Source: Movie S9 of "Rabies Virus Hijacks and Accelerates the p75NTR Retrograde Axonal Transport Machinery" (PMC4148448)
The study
The authors grow mouse embryonic dorsal root ganglion (DRG) explants in two-compartment microfluidic chambers, so that axons cross narrow grooves into a distal channel. They add fluorescent virus to the distal channel only and film particles in the axons in the groove area, comparing them with nerve growth factor and its receptors.

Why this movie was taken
It follows RABV and the neurotrophin receptor p75NTR together in the same axons. Green is EGFP-RABV (EGFP fused to the viral phosphoprotein P; the glycoprotein gene is deleted from the genome and the glycoprotein is supplied by the producer cells). Red is p75NTR, labelled with a fluorescent antibody against its extracellular part. An arrowhead marks one RABV particle. Single overlay panel, spinning disc confocal, 60x lens, one frame every 2 s; the printed clock (min:s) runs from 00:00 to 05:54. The two channels are taken 100-400 ms apart. No scale bar is given, and the direction of the cell body is not labelled.

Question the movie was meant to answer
How does the marked RABV particle behave over time, and how does this relate, if at all, to the p75NTR signal around it?

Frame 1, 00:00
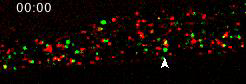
Sensory axons from DRG explants run as a bundle through a microfluidic groove, carrying cargo between their distal ends and cell bodies lying outside the field. In axons generally, dynein hauls endosomes toward the soma along microtubules and kinesins carry cargo outward. p75NTR binds neurotrophins at axon tips, is internalised and travels in signalling endosomes; it also binds the RABV glycoprotein in other work. Virus was added only distally, so RABV particles inside the groove have probably been taken up at axon ends and carried here, most likely still enveloped within endosomes. Because EGFP is fused to the internal P protein, it reports the viral core, not whether the envelope or endosome is intact. The antibody reports p75NTR that was exposed at the surface, whether it remains there or has been internalised.

At the start, both populations are punctate and scattered along the bundle. Many p75NTR puncta lack detectable virus, many RABV puncta lack detectable receptor, and a few overlap. The bright RABV particle just above the arrowhead, probably the marked one, is mostly free of p75NTR signal, with receptor puncta immediately beside it, one overlapping virus. In such crowded axons, proximity could be chance; shared movement would be stronger evidence of a common carrier. One frame cannot show motion or direction.

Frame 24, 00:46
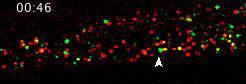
The marked RABV particle spends most of this interval paused, then takes one short step along the axon between about 00:30 and 00:38 and largely stops again. Two other bright RABV particles further along the bundle stay almost in place, so the step is not drift of the whole preparation. The particle probably sits on a carrier that is tethered, or whose motors are disengaged or opposed, and that briefly gained a productive motor run.

p75NTR carriers are far more mobile: the receptor puncta around the virus are rearranged at nearly every time point. Receptor signal touches or overlaps the particle's edge at 00:16 and 00:30, but is mostly absent at 00:24 and 00:38, suggesting passing or neighbouring carriers rather than a stable shared one. At 00:46 a double-positive punctum abuts it. Another, further along the axon, probably approached in the same direction as the step. Which way the soma lies remains unknown.

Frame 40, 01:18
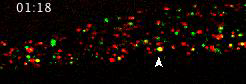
The marked RABV particle stays paused, but its relation to p75NTR changes. It is nearly receptor-free at 00:52, becomes double-positive by 00:56, and is still so at each time point examined to 01:18. For a stationary particle, the channel delay cannot easily explain this overlap. It lasts longer than the brief contacts noted earlier, so passing carriers alone are a less likely explanation.

The double-positive carrier abutting it at 00:46 probably ran past in the direction of the virus's earlier step, since similar puncta lie progressively farther that way at 00:52 and 00:56. A second one approaching from behind may have stopped here and docked or fused with the virus's compartment. A receptor carrier parked alongside, below optical resolution, would look the same; moving off together would be the better test.

Elsewhere, a bright RABV particle with little detectable p75NTR creeps the same way, while another stays put, so virus can move without detectable labelled receptor.

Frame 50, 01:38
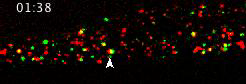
The marked RABV particle now shifts from pause to sustained transport. It stays put through 01:24, has started moving by 01:28, and by 01:38 has covered about a fifth of the field in the direction of its earlier step. It is fastest between 01:28 and 01:34. Another bright RABV particle stays in place, ruling out drift.

p75NTR leaves with it: the particle is double-positive before departure and remains so at 01:28 and 01:32. This greatly strengthens the case for a shared endosome or physically coupled carriers over chance parking. At 01:34 and 01:38 receptor signal leads the virus slightly, which the channel delay could produce in a moving object, although a second, attached or neighbouring receptor carrier is also possible.

A motor probably became engaged or a tether released; dynein is likely if this direction is somaward, still unlabelled. A second double-positive carrier nearby advances the same way more slowly, while a bright receptor-poor RABV particle only creeps.

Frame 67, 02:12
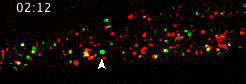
The marked RABV particle parts from its p75NTR partner and reverses. After the long run it only creeps until 01:56, then advances about a twenty-fifth of the field by 02:04, double-positive throughout, so the earlier leading offset was probably channel delay during fast movement.

At 02:06 the single spot resolves into a double-positive punctum in front, near where it had been, and a bright receptor-poor virus behind. The two then move in opposite directions: by 02:10 the virus has lost all of that advance while the double-positive part travels on, and by 02:12 it has turned forward again. Virus in the neighbouring axon stays put, excluding drift, and channel delay is too short to hold the two apart.

The receptor compartment probably split off or uncoupled, perhaps taking some virus with it. A receptor carrier approaching from behind since about 01:50 arrives at the same moment and travels on too, so an exchange in the crowd is not excluded. The reversal suggests that opposing motors, probably kinesin, briefly won on the virus's carrier; vesicles bearing both motor types reverse this way in vitro (PMC10662051). Separable, coupled carriers now fit as well as one shared endosome. RABV elsewhere ran about a seventh of the field forward between 01:38 and 01:50 with almost no detectable receptor.

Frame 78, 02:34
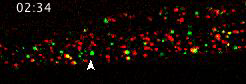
The marked RABV particle shuffles without detectable p75NTR and gains little. It finishes regaining the ground lost in its reversal by 02:16, slips slightly backward until 02:26, then creeps onward to 02:34, ending only about a fiftieth of the field beyond where it stood with receptor at 02:04. RABV in a neighbouring axon stays in place, so this is transport. Receptor puncta touch the virus only briefly, around 02:26, so continuous p75NTR overlap is not required for these short moves. Receptor that is unlabelled or too dim to detect could still be aboard. The halting, two-way motion probably reflects intermittent motor engagement or opposed motors.

The double-positive carrier that probably parted from it moves ahead the same way, widening the gap mainly between 02:16 and 02:24. Behind, two other double-positive carriers travel in this direction, faster after 02:26, and largely keep both signals. Their behaviour supports co-transport of RABV and p75NTR, while the marked particle suggests the association is separable. Both kinds of carrier may use the same motors, although the soma's direction remains unlabelled.

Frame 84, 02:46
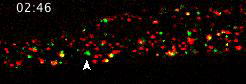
The marked RABV particle creeps only slightly in its established direction, mainly after 02:36, and remains almost free of detectable p75NTR. Its motors are probably only intermittently productive.

Nearby double-positive carriers travel farther the same way. Of the two behind, the one that started farther back overtakes the other between 02:40 and 02:42, and both close on the marked virus while keeping virus and receptor together. Farther back, a bright RABV cluster with p75NTR attached pauses until about 02:36, then runs steadily, covering about a tenth of the field. Ahead, one double-positive carrier is nearly stationary while a receptor-rich neighbour passes it after 02:42. Shared movement over several time points supports co-transport better than overlap alone, and the differing speeds argue for carrier-by-carrier motor control.

By contrast, a stationary RABV particle in the neighbouring axon becomes double-positive at 02:36, keeps weaker receptor overlap at 02:38 and is largely receptor-poor from 02:40, showing how a passing receptor carrier can mimic association. The soma's direction remains unlabelled.

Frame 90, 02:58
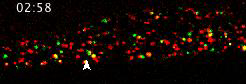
The marked RABV particle is stalled, making no net advance beyond slight jitter, while its neighbours keep travelling. It remains largely receptor-poor until 02:56. Some p75NTR signal touches it at 02:58, but a double-positive carrier has just drawn up behind, so that is not yet evidence of a new association.

That carrier and its companion, the two followers noted earlier, close on the virus while keeping both signals. The companion may pass beneath it by 02:58, though the jump makes its identity uncertain. Farther back, another double-positive carrier covers about a tenth of the field and passes a stationary RABV particle without taking it along. Proximity alone therefore does not couple cargoes, and the stalled particle probably lacks productive motor engagement rather than an available track.

The bright RABV–p75NTR cluster advances together to 02:56. By 02:58 a virus-rich punctum lies ahead of a receptor-rich, still double-positive one. Channel delay is too short for this gap at its observed speed, so the cluster probably held separable carriers, unless another virus was already nearby.

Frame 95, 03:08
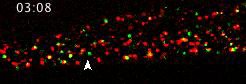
The marked RABV particle stays stalled while two double-positive carriers overtake it, so receptor contact alone neither starts its transport nor lasts. The p75NTR signal touching it at 02:58 belonged mainly to the nearer follower, which overlaps its edge at 03:00, is clear by 03:02, and runs on in the established direction, slowing by 03:06 to near rest. Its companion did pass beneath by 02:58 and continues ahead. Both keep virus and receptor together throughout, while the marked particle is again largely receptor-poor. Carrier-specific motor engagement or tethering probably explains this difference better than a blocked axon.

In the RABV–p75NTR cluster behind, the signals gapped at 02:58 overlap again at 03:00, then resolve into two puncta by 03:04; one runs ahead and is double-positive at 03:08, leaving a receptor-rich one behind. The cluster thus probably held separable carriers. In the neighbouring axon, the stationary virus overlaps receptor weakly around 03:06, another brief encounter.

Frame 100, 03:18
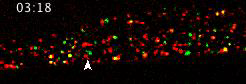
The marked RABV particle remains stalled and largely receptor-poor through 03:18, with p75NTR puncta passing close by. The particle is probably tethered or without productive motor engagement, because the bundle around it keeps carrying cargo.

Ahead of it, the nearer of the two followers that overtook stays almost at rest, still double-positive. Its companion, which had passed first, keeps both signals while running on and slowing, covering about a twentieth of the field. Behind, the virus-bearing carrier that left the cluster pauses until 03:12, then runs a similar distance in the established direction. Its p75NTR stays overlapping, but extra receptor signal shifts from its leading to its trailing side, so a neighbouring receptor carrier is probably being passed.

A bright, mostly receptor-poor RABV particle beside it advances comparably, mainly after 03:12, with only fleeting receptor contact. Detectable p75NTR is therefore neither sufficient for transport nor required for these moves, though unlabelled receptor could be aboard. The stationary RABV in the neighbouring axon becomes double-positive at 03:10 and 03:16 without leaving, consistent with repeated passing encounters.

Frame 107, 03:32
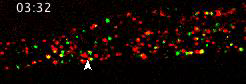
The marked RABV particle remains stalled, with only slight jitter, while the axons around it keep transporting cargo in the established direction. It stays largely receptor-poor through 03:28, then gains p75NTR overlap at 03:30 and 03:32. A double-positive carrier reaches its side at just that time, so this is probably another encounter rather than a new association.

That carrier covers about a tenth of the field, advancing until 03:24, hesitating to 03:28, then running on. Its receptor signal weakens at 03:28 but is back by 03:30. Far behind, a bright double-positive carrier goes a similar distance, accelerating after 03:28, whereas the foremost one ahead barely moves. Motor engagement or tethering therefore probably varies from carrier to carrier.

In the neighbouring axon, a p75NTR-rich carrier with some virus signal approaches the stationary RABV particle, overlaps it at 03:30 and probably continues beyond it by 03:32, leaving it behind. This supports the earlier inference that passing carriers cause transient double-positivity.

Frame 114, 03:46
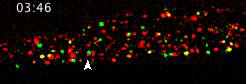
The marked RABV particle remains stalled while transport continues past it, and the double-positivity gained at 03:30 proves transient. From 03:36 it is largely receptor-poor, with p75NTR puncta touching only its edges. The double-positive carrier beside it moves ahead, slowly and with hesitation to 03:44, then probably in a fast jump by 03:46. That favours a passing encounter over shared packaging.

In the neighbouring axon, the long-stationary RABV particle makes a short step in the established direction between 03:34 and 03:36, then pauses again, with little detectable p75NTR. The marked virus holds its place, so this is not drift. A tether probably released or a motor briefly engaged, without visible receptor arriving first.

Far behind, double-positive carriers keep advancing at different speeds. One covers about an eighth of the field as its receptor signal fades, whereas another arrives after it and nearly stops. Fading could mean separation from p75NTR, or departure of an overlapping receptor carrier. Ahead, the foremost pair resumes slow movement, both still double-positive.

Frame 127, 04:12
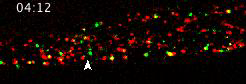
The marked RABV particle stays stalled with slight jitter, so it has now had almost no net movement for over a minute while transport around it continues. p75NTR overlaps it clearly at 03:54 and again at 04:02, when a double-positive carrier from behind reaches it, but the particle is largely receptor-poor in between and from 04:04. Such single-frame contacts fit passing carriers rather than lasting association.

A double-positive carrier in a nearby axon runs up to 04:00, then nearly stops alongside the marked virus. Farther back, a large one creeps about a fifteenth of the field and keeps both signals, whereas a mostly receptor-poor RABV particle probably runs about a fifth by 04:00 and pauses beside a resting double-positive one. Motor engagement thus probably varies irrespective of detectable p75NTR.

The foremost double-positive carrier speeds up after 04:00 and reaches the field's edge, its receptor signal weakening, perhaps through separation. In the neighbouring axon, the long-paused virus steps forward between 04:04 and 04:08, just after receptor touches it, but leaves largely receptor-poor. Its earlier step lacked such contact, so a trigger is unproven.

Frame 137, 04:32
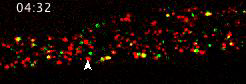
The marked RABV particle stays stalled and largely receptor-poor while transport continues around it, so its arrest is probably local to its carrier, such as a tether or unproductive motors.

In a nearby axon, a double-positive carrier emerges from the crowded region by 04:16 and runs steadily in the established direction to 04:32, covering about a quarter of the field with both signals together. Such sustained joint movement is strong evidence of RABV–p75NTR co-transport. Behind the marked virus, the large double-positive carrier creeps until 04:18, then covers about a tenth of the field, fastest after 04:22. The mostly receptor-poor virus ahead of it runs farther and becomes double-positive from about 04:22; it has probably met a receptor carrier, since receptor lay at its leading side beforehand.

In the neighbouring axon, a double-positive carrier drifts a short way in the opposite direction, perhaps under opposing motors. The virus that stepped at 04:04 is paused again, with only fleeting receptor contact at 04:22.

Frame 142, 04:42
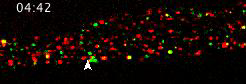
The marked RABV particle stays stalled and largely receptor-poor, even as other virus gathers beside it. The nearest double-positive carrier behind it, probably the formerly receptor-poor virus that met receptor at about 04:22, moves up to its side by 04:38–04:40 while its p75NTR signal is lost, first persisting at the trailing edge at 04:36. A mostly receptor-poor RABV particle, overlapping receptor clearly only around 04:34, runs about a sixth of the field and probably joins it by 04:40. The two then stop near the marked virus, so this stretch may favour pausing, perhaps through tethering or crowding, though they may lie in different axons.

Farther back, another RABV carrier shifts slightly backward, then after 04:36 runs about a tenth of the field, leaving a receptor-rich punctum behind while retaining weaker p75NTR overlap. This again suggests separable neighbours as well as shared carriers. By contrast, the large double-positive carrier that had crept behind the marked virus keeps both signals as it accelerates after 04:38, supporting co-transport. The carrier that had been running steadily to 04:32 nearly stops after 04:36, still double-positive.

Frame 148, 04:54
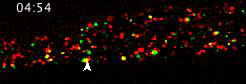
The marked RABV particle stays stalled and mostly receptor-poor, while the virus that gathered beside it shifts a short way in the established direction, mainly between 04:44 and 04:48, drawing level or slightly past it. That neighbour overlaps p75NTR at most time points from 04:48 to 04:54. It may have regained a receptor partner, but crowding here makes identities uncertain and a parked receptor carrier would look the same.

Elsewhere, motor engagement again probably switches carrier by carrier. In a nearby axon, a double-positive carrier runs until 04:48, then stops with both signals intact. Farther back, another covers about a tenth of the field, slowing after 04:50, still double-positive, which supports co-transport. A virus-rich carrier behind the marked one rests until 04:50, then accelerates sharply by 04:54, while the bright double-positive one ahead of it only creeps after 04:48.

In the neighbouring axon, a p75NTR punctum overlaps the paused virus and passes on, leaving it behind.

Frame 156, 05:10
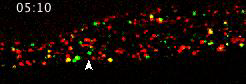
The marked RABV particle stays stalled and almost free of detectable p75NTR while virus beside it resumes transport. The neighbour that gathered next to it shows double-positivity by 04:56, then moves off after that in the established direction, covering about a fifteenth of the field with both signals together. Shared departure favours a coupled receptor partner over the parked receptor carrier I had left open at 04:54, and shows that pausing here is reversible.

The virus-rich carrier from behind makes the longest run, about a third of the field in 16 s. It overtakes the bright double-positive carrier, hesitates near it at 05:00–05:02, then passes the marked virus after 05:08. p75NTR overlaps it throughout but shifts between its edges, partly explicable by channel delay at this speed. The overtaken carrier, still double-positive, advances until about 05:00–05:02, then stops.

Tracks past the marked virus are therefore usable, so local tethering or unproductive motors probably hold it. The paused virus in the neighbouring axon also stays, despite brief receptor contact.

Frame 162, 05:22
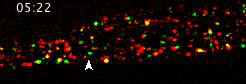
The marked RABV particle stays stalled through 05:22, touched by p75NTR only at its edge around 05:16–05:18, while virus just past it keeps being transported. The virus-rich carrier that passed it covers about a sixth of the field in the established direction: it overtakes its double-positive neighbour around 05:14, slows from 05:16 to 05:20, then jumps ahead. It shows p75NTR overlap at most time points, with the balance of virus and receptor changing.

The carrier at 05:10 was already two virus puncta. The receptor-poor one lags, meets the overtaken, paused carrier around 05:16 and is distinct again behind it by 05:22. Such meetings resemble co-packaging but are separable, so joint runs remain the stronger evidence.

Farther back, a p75NTR-rich carrier with virus signal advances about a twelfth of the field after 05:14, whereas the double-positive one behind the marked virus only creeps. The paused virus in the neighbouring axon repeatedly gains receptor overlap without leaving. Motor engagement or tethering, rather than receptor contact, probably sets who moves.

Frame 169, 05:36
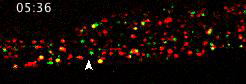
The marked RABV particle stays stalled, apart from slight jitter, and largely receptor-poor while transport past it continues, still consistent with tethering or unproductive motors. It overlaps p75NTR clearly only at 05:32, another brief contact. The clearest co-transport here is in a nearby axon behind it, where a double-positive carrier runs about a third of the field with both signals together and passes a nearly resting double-positive one after 05:34. Lower in the bundle, another probably covers about a quarter of the field, slowing after 05:32, though crowding blurs its identity there.

Ahead, the virus-rich carrier runs on to the field's edge by 05:34 with receptor overlap. The receptor-poor virus that had lagged behind the paused double-positive carrier meets it again and is distinct ahead of it by 05:36, leaving it almost in place. In the neighbouring axon, a double-positive carrier similarly reaches the paused virus and apparently passes it by 05:36. The double-positive carrier behind the marked virus steps forward only after 05:32. Meeting thus does not couple cargoes; each carrier's motor state probably decides.

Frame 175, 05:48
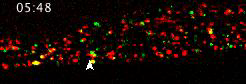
The marked RABV particle stays stalled even though p75NTR stays on or against it from 05:40 to 05:48, longer than most recent contacts. Labelled receptor traffic is crowding in, so this may be serial encounters rather than a new partnership; only joint departure would separate the two.

Transport continues beside it. A virus carrier from behind, with receptor at its leading side or overlapping, covers about a seventh of the field, mostly from 05:38 to 05:46, and slows against the marked virus. The brighter double-positive carrier just below it rests until 05:44, then steps forward with both signals intact. The stretch therefore remains passable, and a tether or unproductive motors still explain the stall best.

Ahead, a double-positive carrier catches up with a creeping receptor-poor virus, and by 05:46 they form one bright double-positive spot. Earlier meetings came apart, so fusion cannot be assumed. In the neighbouring axon, the double-positive carrier has clearly passed by 05:40, leaving the paused virus receptor-poor.

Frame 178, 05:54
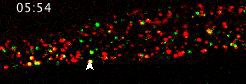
The marked RABV particle ends the movie still stalled, and the receptor contact I left open at 05:48 resolves mainly as an encounter. A double-positive carrier, probably the one that had slowed against it, leaves in the established direction by 05:50 and continues to 05:52. The marked virus stays behind, mostly virus signal by 05:54 with only weak p75NTR on it. The double-positive carrier just below it barely moves.

Ahead, the bright spot formed at 05:46 stays compact until 05:52, then by 05:54 resolves into a receptor-rich, double-positive punctum in front and a virus-rich one with weaker p75NTR behind. This argues against stable fusion. A third double-positive carrier alongside advances a short way, mostly from 05:50 to 05:52. The neighbouring axon's virus stays paused.

Overall, the marked virus made its one long run with p75NTR, parted from that signal, reversed briefly and stalled after a few short moves. RABV and p75NTR can thus share transport, but detectable receptor neither ensures motion nor is needed for every move. Motor engagement or tethering probably decides; the soma's direction remains unlabelled.

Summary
RABV taken up at distal axon ends probably travels in endosomes hauled along microtubules by motors, among carriers holding internalised p75NTR. Nearly all virus that moves far here goes one way along the bundle, probably toward the soma, although that direction is not labelled; backward movements are short. Each carrier alternates runs and pauses largely independently of its neighbours.

The marked RABV particle took one short step at about 00:30–00:38 and paused. It became p75NTR-positive by 00:56 and made its one long run with the receptor signal from about 01:26 to 01:38, covering a fifth of the field. It crept, then advanced a little more, still double-positive, to 02:04. At 02:06 the spot resolved in two: a double-positive carrier moved on ahead, while the receptor-poor virus went backward until 02:10. After regaining that ground and a few short moves to about 02:46 it stayed stalled to 05:54. Other RABV–p75NTR carriers ran past it, so its arrest was probably local, through a tether or unproductive motors.

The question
The movie answers this partly. The marked RABV particle behaves in a stop-and-go manner. p75NTR overlaps it in all 35 frames from 00:56 to 02:04, which include its only long run and most of its net advance. It overlaps in none of the 21 frames from 02:06 to 02:46, which include the reversal. Joint departure at 01:26–01:32 is good evidence of co-transport, because a merely passing carrier would not have left with it.

The link is not strict. The particle waited about 30 s while double-positive, slowed before losing the signal, and made short moves both ways without it (02:06–02:46). During the stall p75NTR overlaps it in about one frame in six, no more than at other places in the crowded bundle, and these contacts (such as 03:30, 03:54, 04:02, 05:32 and 05:40–05:48) did not restart it. One particle shows correlation; it cannot show that p75NTR drives transport.

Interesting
1. RABV with almost no detectable p75NTR ran about a seventh of the field between 01:38 and 01:50, at about four-fifths of the marked particle's average speed in its long run. Largely receptor-poor RABV probably also ran about a fifth by 04:00 and a sixth by 04:40. RABV may use other receptors (NCAM and the nicotinic acetylcholine receptor are known; PMC6070286), or keep its motors without p75NTR. Confidence is moderate, since unlabelled receptor could be aboard. Test: film RABV in p75NTR-knockout axons, comparing speeds and pauses.

2. Several carriers slowed or stopped near the stalled virus (03:00–03:06, 04:38–04:54), and some later left. The stretch may favour tethering, for example by mitochondria or microtubule ends. Confidence is low; crowding could mislead. Test: map pauses of many particles against labelled mitochondria and microtubules.

3. RABV and p75NTR puncta met, merged optically and came apart (02:58–03:04, 05:46–05:54), and at 02:06–02:10 the two parts of the marked spot moved in opposite directions. This could mean passing, transient docking or endosome fission, with opposing motors pulling the parts apart. Confidence is high that signals separated, low on mechanism. Test: faster simultaneous two-channel imaging in single axons with an endosome membrane marker, plus correlative electron microscopy.

